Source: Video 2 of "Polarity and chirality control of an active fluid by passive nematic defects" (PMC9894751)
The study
The authors build a cell-free system from purified proteins. Kinesin motors attached to a fluid supported lipid bilayer propel short, stabilised microtubules (about 2 µm) through a two-dimensional layer of short actin filaments (about 0.8 µm) that has no motors of its own. The actin layer is a nematic: neighbouring filaments share an orientation but have no head-to-tail direction, and it contains defects where that orientation is undefined. The study asks how such a passive layer affects moving filaments.

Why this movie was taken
It is part of the basic description of the system. Grey is actin (Alexa Fluor 488 phalloidin); cyan is microtubules (Alexa 647). ATP and the depletant methylcellulose are present. Single panel, TIRF microscopy, ×100 objective, field about 130 µm. Frames are 5 s apart; the printed clock (min:s) runs from 00:00 to 12:55. Scale bar 50 µm. The microtubule density for this movie is not stated.

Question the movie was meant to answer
How do the microtubules move and orient relative to the actin filaments around them?

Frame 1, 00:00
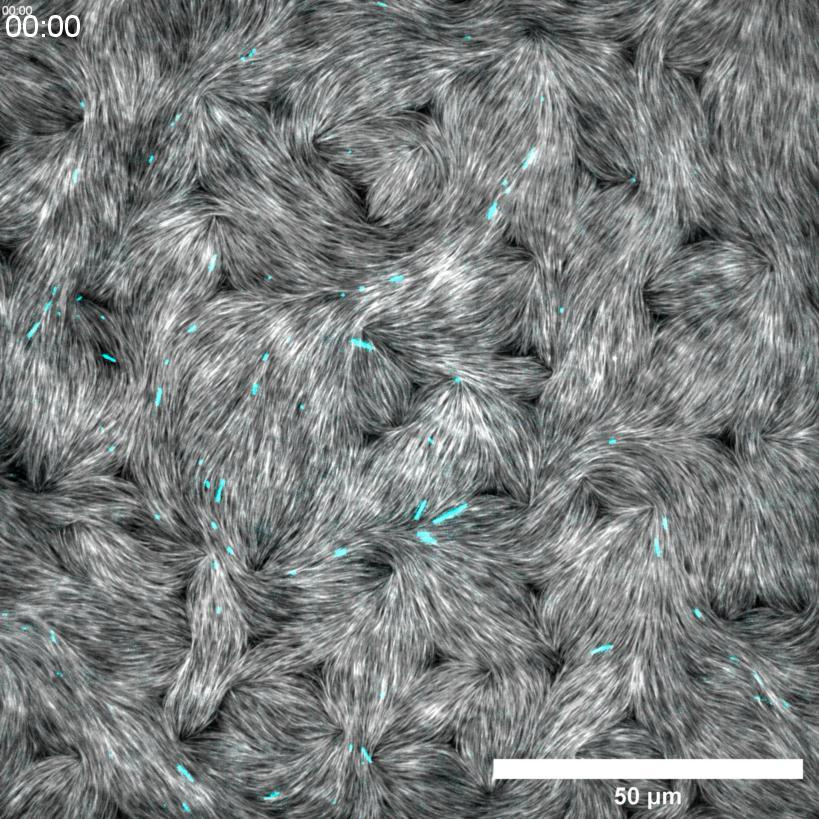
Kinesins anchored by lipids walk toward microtubule plus ends using ATP, so each microtubule should glide with its minus end leading. Because the bilayer is fluid, the motors can slip backward in it, and propulsion depends on membrane drag as well as stepping. Methylcellulose crowds both filament types onto the membrane, where they share almost one plane. The actin has no motors, so it can steer a microtubule only by steric contact and by its resistance to being displaced. Since a nematic has an axis but no head or tail, it could set a microtubule's line of travel without choosing between the two directions along it. The movie tests whether microtubules follow that axis or cut across it, and whether they disturb the actin.

At this moment the actin is dense and locally well aligned, but its orientation turns over roughly ten micrometres and breaks down at many defects, several of them dark and probably actin-poor. The microtubules are sparse, so actin should influence them more than they influence one another. Most elongated ones already lie along neighbouring actin, as in the band crossing the centre; one beside a central defect, where the actin bends sharply, appears to lie across some of it. A single frame cannot show gliding, and alignment could have arisen during assembly.

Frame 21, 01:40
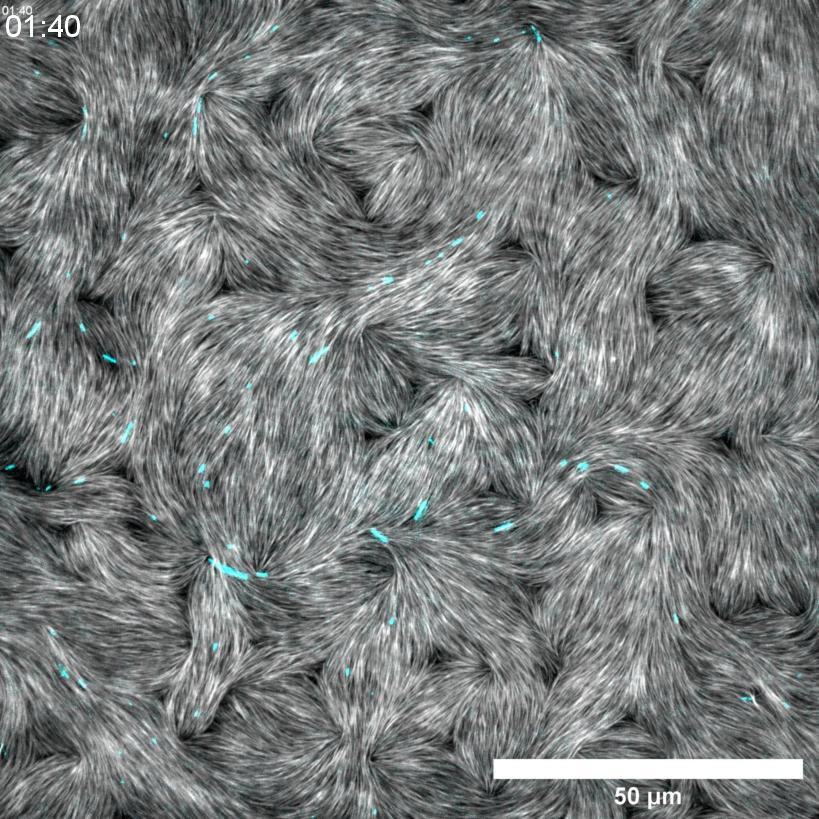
The kinesins are driving sustained gliding, and the actin is steering it. The microtubule that lay across the central defect left it, entered the neighbouring curved actin and turned through tens of degrees with the bend, covering roughly 45 µm at about 0.5 µm/s. Alignment is therefore maintained during motion and is not just left over from assembly. Off-axis displacement probably meets more steric resistance from the actin, keeping the leading end on the local axis.

Along the same curved stretch, another microtubule had earlier glided the opposite way, as expected if each filament's own polarity sets its direction and the apolar actin sets only the line.

Two microtubules below the centre converged by 00:15 and travelled together past an actin defect, apparently catching a slower one ahead. Shared tracks and depletion attraction could both favour this bundling. A few microtubules barely moved, perhaps because they are stuck or have too few working motors. The main actin defects stay in place, so sparse traffic has not visibly reorganised the layer.

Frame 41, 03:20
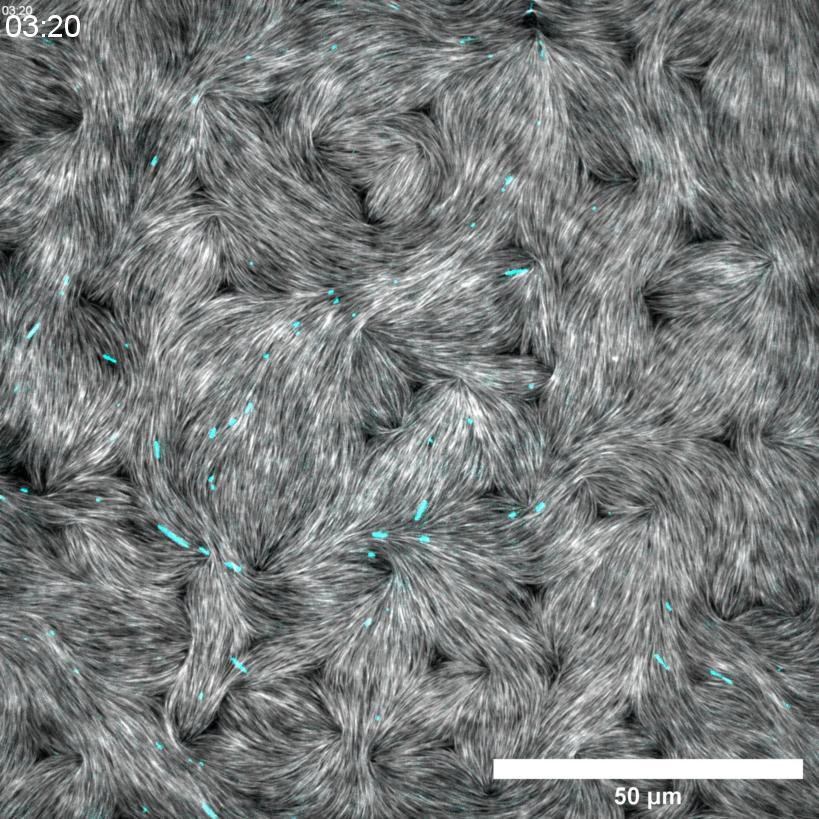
The actin now acts as shared track. One microtubule glided along the band below the centre, passed the paired actin defects, then swung upward with the curved actin, covering about 48 µm at roughly 0.5 µm/s. A second followed the same band about 50 s behind and had reached the paired defects by 03:20. Since they were well separated, the actin pattern, rather than contact between them, probably set this shared stretch.

Steering is strong but not absolute. Another microtubule left horizontally aligned actin and cut obliquely across the narrow, near-vertical actin column below those defects, slowing from about 0.5 to 0.35–0.4 µm/s. Kinesin force can apparently push a microtubule between misaligned filaments, and the slowing fits added steric resistance, although fewer engaged motors could do the same.

The long microtubule beside the defects advanced until about 02:15, then stopped while others glided past, so its arrest is individual, perhaps from surface sticking or an obstruction. The main actin defects persist, so this traffic has still not visibly remodelled the layer.

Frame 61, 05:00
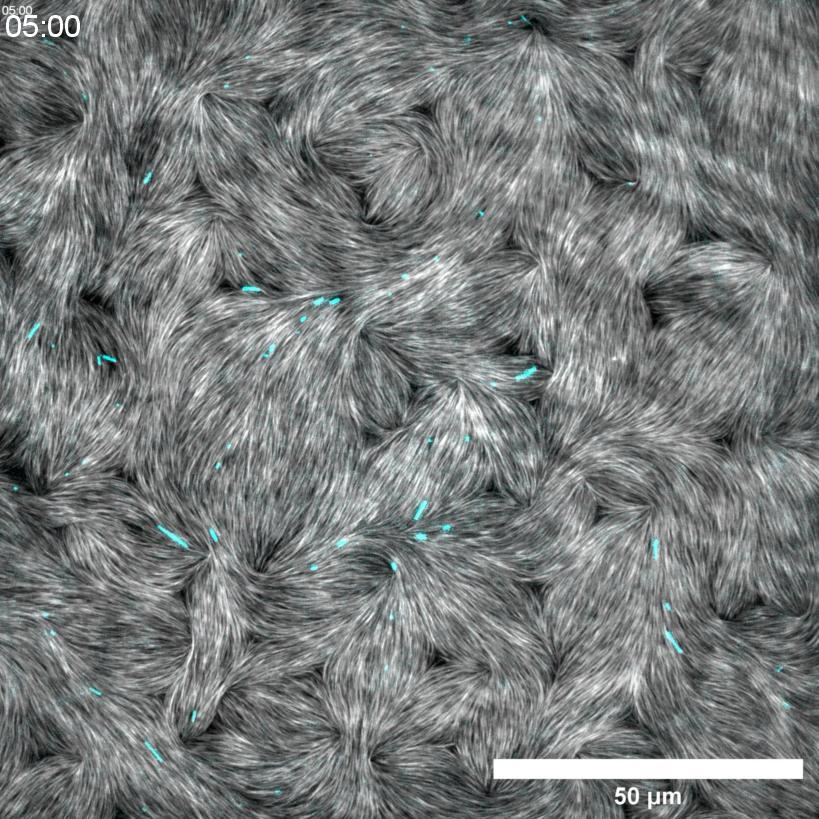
The actin's bends can turn a microtubule almost completely around without any change in its polarity. To the right of centre, a long microtubule moved off from one defect, turned down the neighbouring near-vertical actin, then swung into the transverse band beside the next defect. Its heading rotated by roughly 150° over about 22 µm. It averaged only 0.2 µm/s, nearly pausing around 04:10–04:25 before accelerating. Reorientation by disordered or sharply bent actin may cost speed, although changing motor engagement could also explain the pause.

At the paired defects, the follower seen at 03:20 did not repeat its leader's upward swing. It glided past the arrested microtubule into the transverse actin on the far side and left view at about 0.4 µm/s. Where actin bands fan apart, two microtubules arriving by one track can therefore take different branches.

The microtubule that cut across the actin column emerged, continued toward the lower central defect and regained about 0.5 µm/s before leaving view. That favours temporary resistance inside the column over lasting motor loss.

Toward the lower right, two microtubules followed the same converging actin at only about 0.2 and 0.1 µm/s, so slow gliding also stays guided. The long microtubule beside the paired defects remains arrested, and the main defects persist.

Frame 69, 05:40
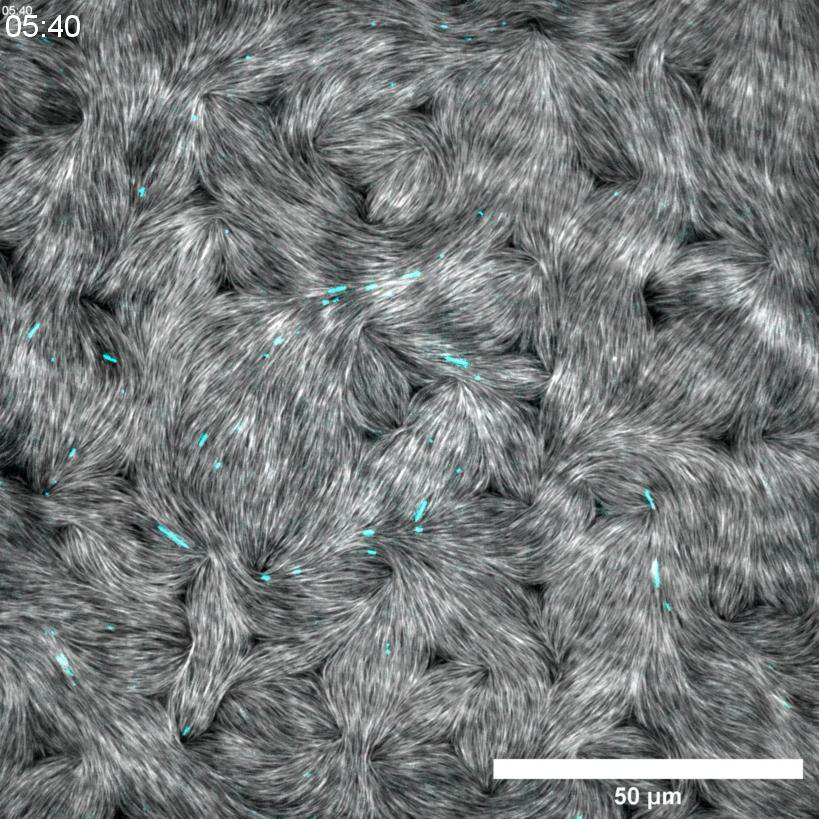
The actin keeps setting the line of travel, and successive microtubules repeat the same turn. The microtubule that had been turned around right of centre glided about 11 µm inward from the defect, rotating by roughly 40–50° as its actin band curved. It averaged nearly 0.3 µm/s, faster than during its sharp turn, consistent with an easier passage through better-aligned actin, though motor number could also have changed.

Beside the long arrested microtubule, a shorter one moved off along the arc of actin, switching its tilt from one side to the other at about 0.4 µm/s. Working motors are evidently available nearby, which strengthens the case for individual arrest. In the central band, several microtubules advanced the same way at about 0.35 µm/s, keeping to the shared axis.

An actin band at the far right brightened with no visible microtubule crossing it. Passive actin fluctuation or uneven illumination could explain this, so it is not evidence of remodelling by traffic; the main defects remain.

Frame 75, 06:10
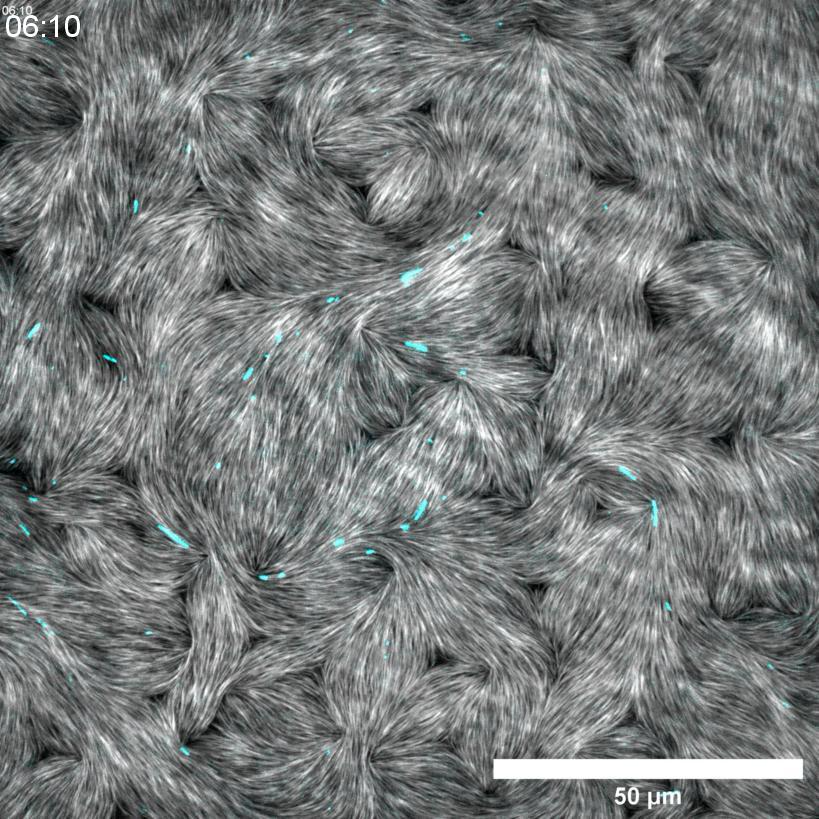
The actin is now gathering microtubules into a shared lane, where differences in speed bring them into contact. In the central band, a microtubule gliding at about 0.4 µm/s reached a slower one by about 05:50; afterwards a thicker, apparently side-by-side pair advanced together. Depletion attraction could hold them, and pooled motors might help the slow partner. A small microtubule behind them barely advanced in the same lane, so alignment alone does not ensure speed.

Just below, a microtubule travelled the opposite way along its actin, slowing from about 0.45 to 0.15–0.2 µm/s as it neared the central defect. Converging actin may resist it, although motor loss is possible.

Right of centre, one microtubule rounded the curved actin at about 0.2 µm/s, turning roughly 30°, while another came up the near-vertical actin towards that bend at 0.33 µm/s.

The far-right actin brightening has partly faded, again without visible traffic, and the main defects persist.

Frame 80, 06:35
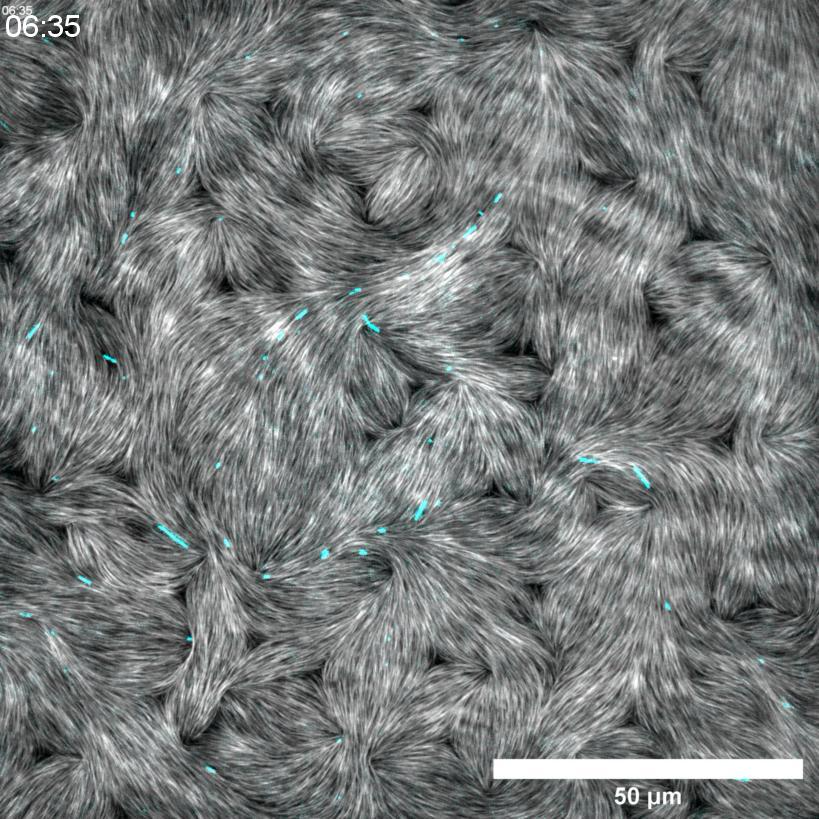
The shared actin lane lets microtubules pass one another, so the thick pair seen at 06:10 was probably an overtaking event and not a stable bundle. In the central band the pair separated by about 06:20: the faster partner glided on at about 0.5 µm/s, the slower at about 0.2, both along the actin axis. Further back, another at about 0.5 µm/s merged with a nearly stationary microtubule and emerged ahead of it. Depletion attraction was evidently too weak to hold these partners, whose propulsion stayed individual.

The microtubule nearing the central defect held about 0.33 µm/s, so its earlier slowing was not a lasting loss of drive. Its heading turned by roughly 30° and it curved slightly at the defect, as expected if its leading end follows sharply bending actin.

Right of centre, a second microtubule entered the bend behind the first, apparently hesitating at 06:15–06:25 before turning. The arrested microtubule and main defects remain.

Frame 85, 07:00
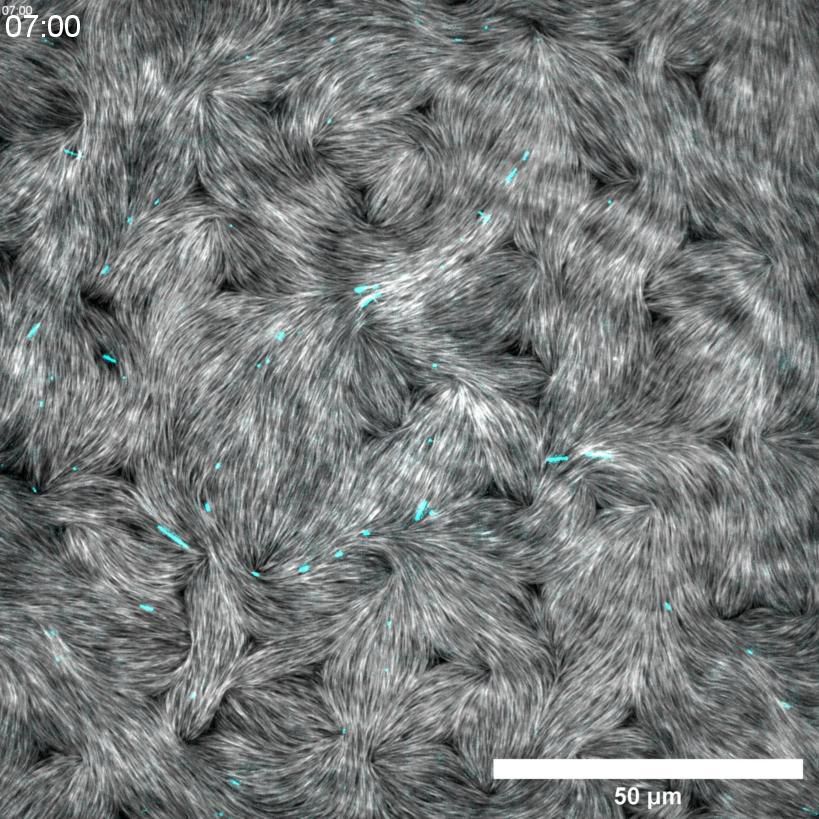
Travel along the actin has made one microtubule nearly double back without changing its polarity. The one that reached the central defect followed the hairpin where two actin bands meet. Its leading end stayed in front as it swung through about 110°, from gliding against the central traffic to gliding with it. Its tip covered roughly 6 µm, averaging 0.2–0.25 µm/s, down from 0.33. At about 06:50 the body was visibly hooked, its front already in the new band while its rear still lay in the old one. Motors on the rear probably kept pushing while actin confined the tip, so the microtubule bent; the slowing fits added resistance, though motor changes remain possible.

The turn brought it beside two microtubules in the central band, where one at about 0.4 µm/s had just caught another at about 0.1. Bends around defects can thus merge opposing traffic.

Right of centre, the follower completed the leader's turn at about 0.3 µm/s, closing the gap. The main defects and the arrested microtubule persist.

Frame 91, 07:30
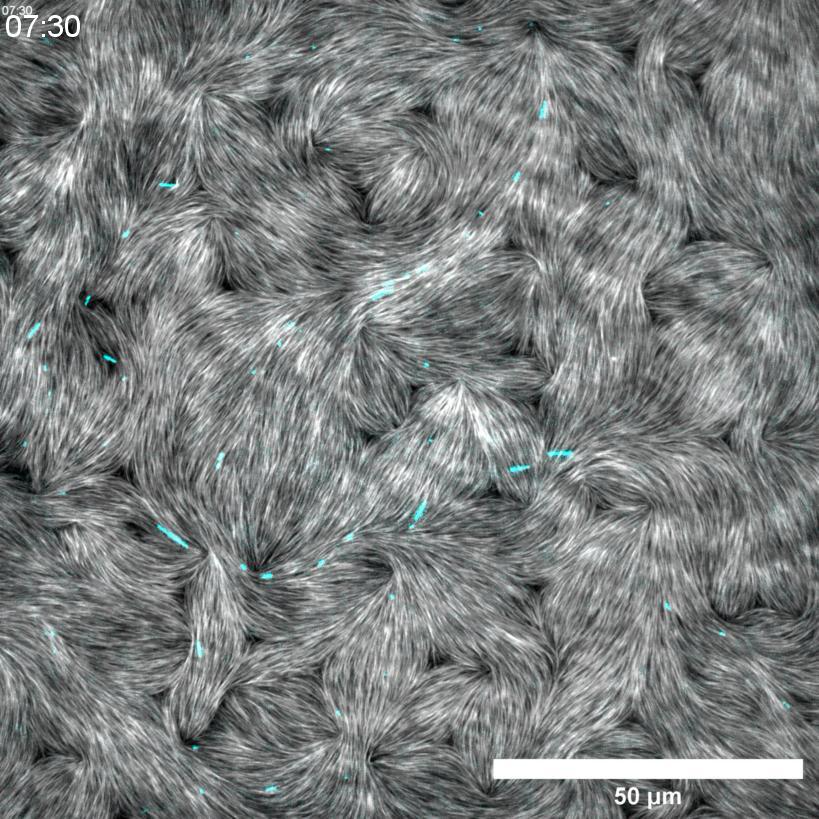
The actin's steering gave two contrasting outcomes in this interval. At the lower left, a microtubule gliding nearly transversely reached the narrow actin column that another had cut across at 03:20. This one turned by roughly 60° and ran down the column, averaging about 0.35 µm/s. At the upper left, another crossed steeply oriented actin at a large angle, holding about 0.5 µm/s for some 16 µm. Crossing therefore need not slow a microtubule. Looser local packing, better motor engagement or a slight lift over the actin might explain the difference, but none is resolved here.

In the central band, the cluster formed at the hairpin separated: one microtubule moved ahead at about 0.35 µm/s while a thicker group crept forward, again favouring individual propulsion over stable bundling. Farther along, two microtubules became more vertical as their actin fanned toward the upper defect.

Below centre, several microtubules queued along one curved lane and bunched behind a slow leader near the defect. The arrested microtubule and main defects persist.

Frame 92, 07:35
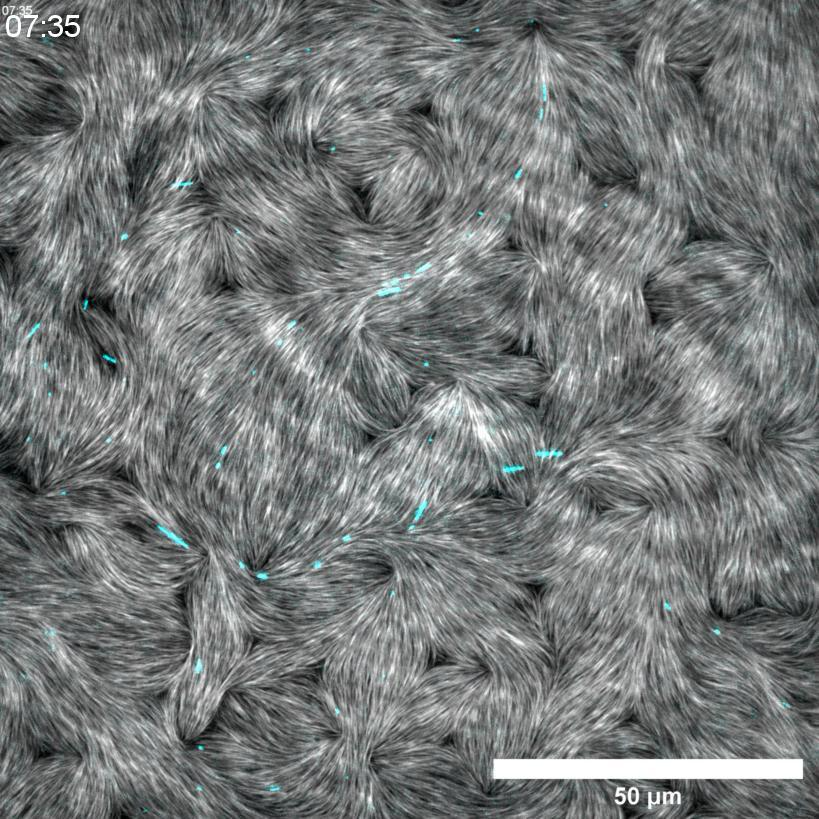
Steering remains local, and propulsion belongs to each microtubule. At the upper left, the microtubule crossing steep actin kept about 0.5 µm/s, but its heading rotated by roughly 10–15° at the edge of actin that arches away ahead. This small turn may be the start of steering, and one step cannot show whether it will align. Actin brightness changed around it, but no clear wake was left along its path, so lasting displacement of the actin is not demonstrated.

Below the upper defect, what looked like one microtubule resolved into two in line along near-vertical actin, the front one advancing about 3 µm while the rear one hardly moved. A smaller pair separated similarly left of centre. Both again suggest overlap during overtaking rather than stable bundling.

The microtubule in the lower-left column sped up to about 0.5 µm/s, consistent with less resistance once aligned. The queued microtubules below centre crept at only 0.1–0.15 µm/s, and the main defects persist.

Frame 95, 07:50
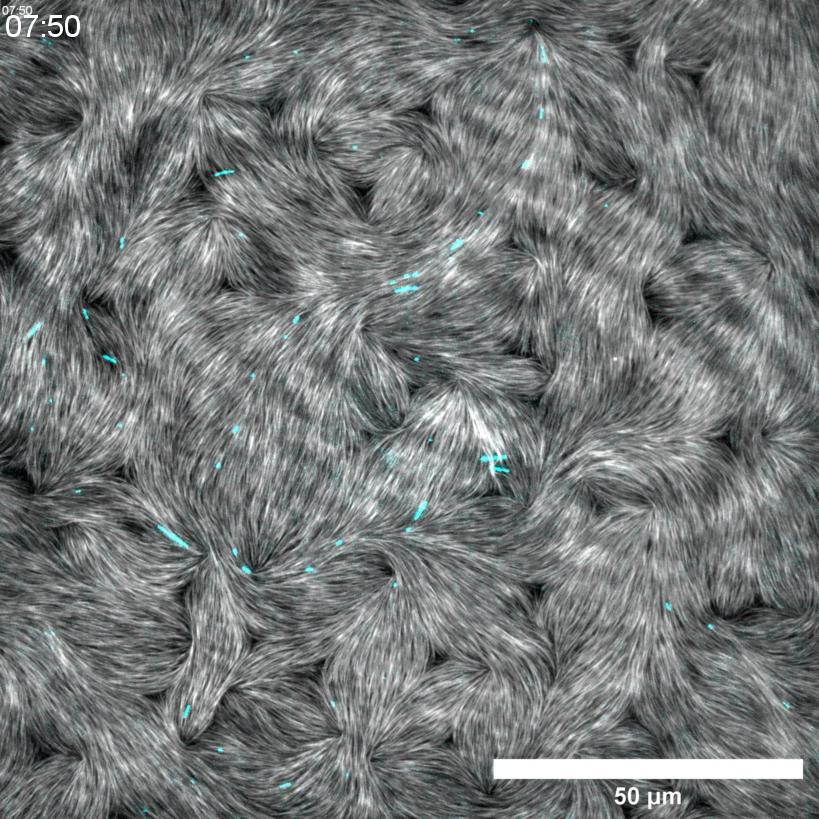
Right of centre, two microtubules gliding the same way met steep, bright actin with different results. The leader slowed to about 0.13 µm/s, while the follower, moving at about 0.6 µm/s, drew alongside and slightly ahead within 15 s. Both stayed broadly transverse to that actin, so the slowing was individual: the leader may have fewer working motors or be locally obstructed. Bright actin lay against them, but it was already bright earlier, so compression by the microtubules is unproven.

At the upper left, the crossing microtubule held about 0.46 µm/s past a defect and did not keep turning toward the actin. Its small rotation at 07:35 therefore now looks like wobble, not the start of alignment.

In the lower-left column, the aligned microtubule kept 0.5 µm/s toward the closed end. In the central band the slow group opened into side-by-side filaments, again favouring weak attachment. The arrested microtubule and main defects persist.

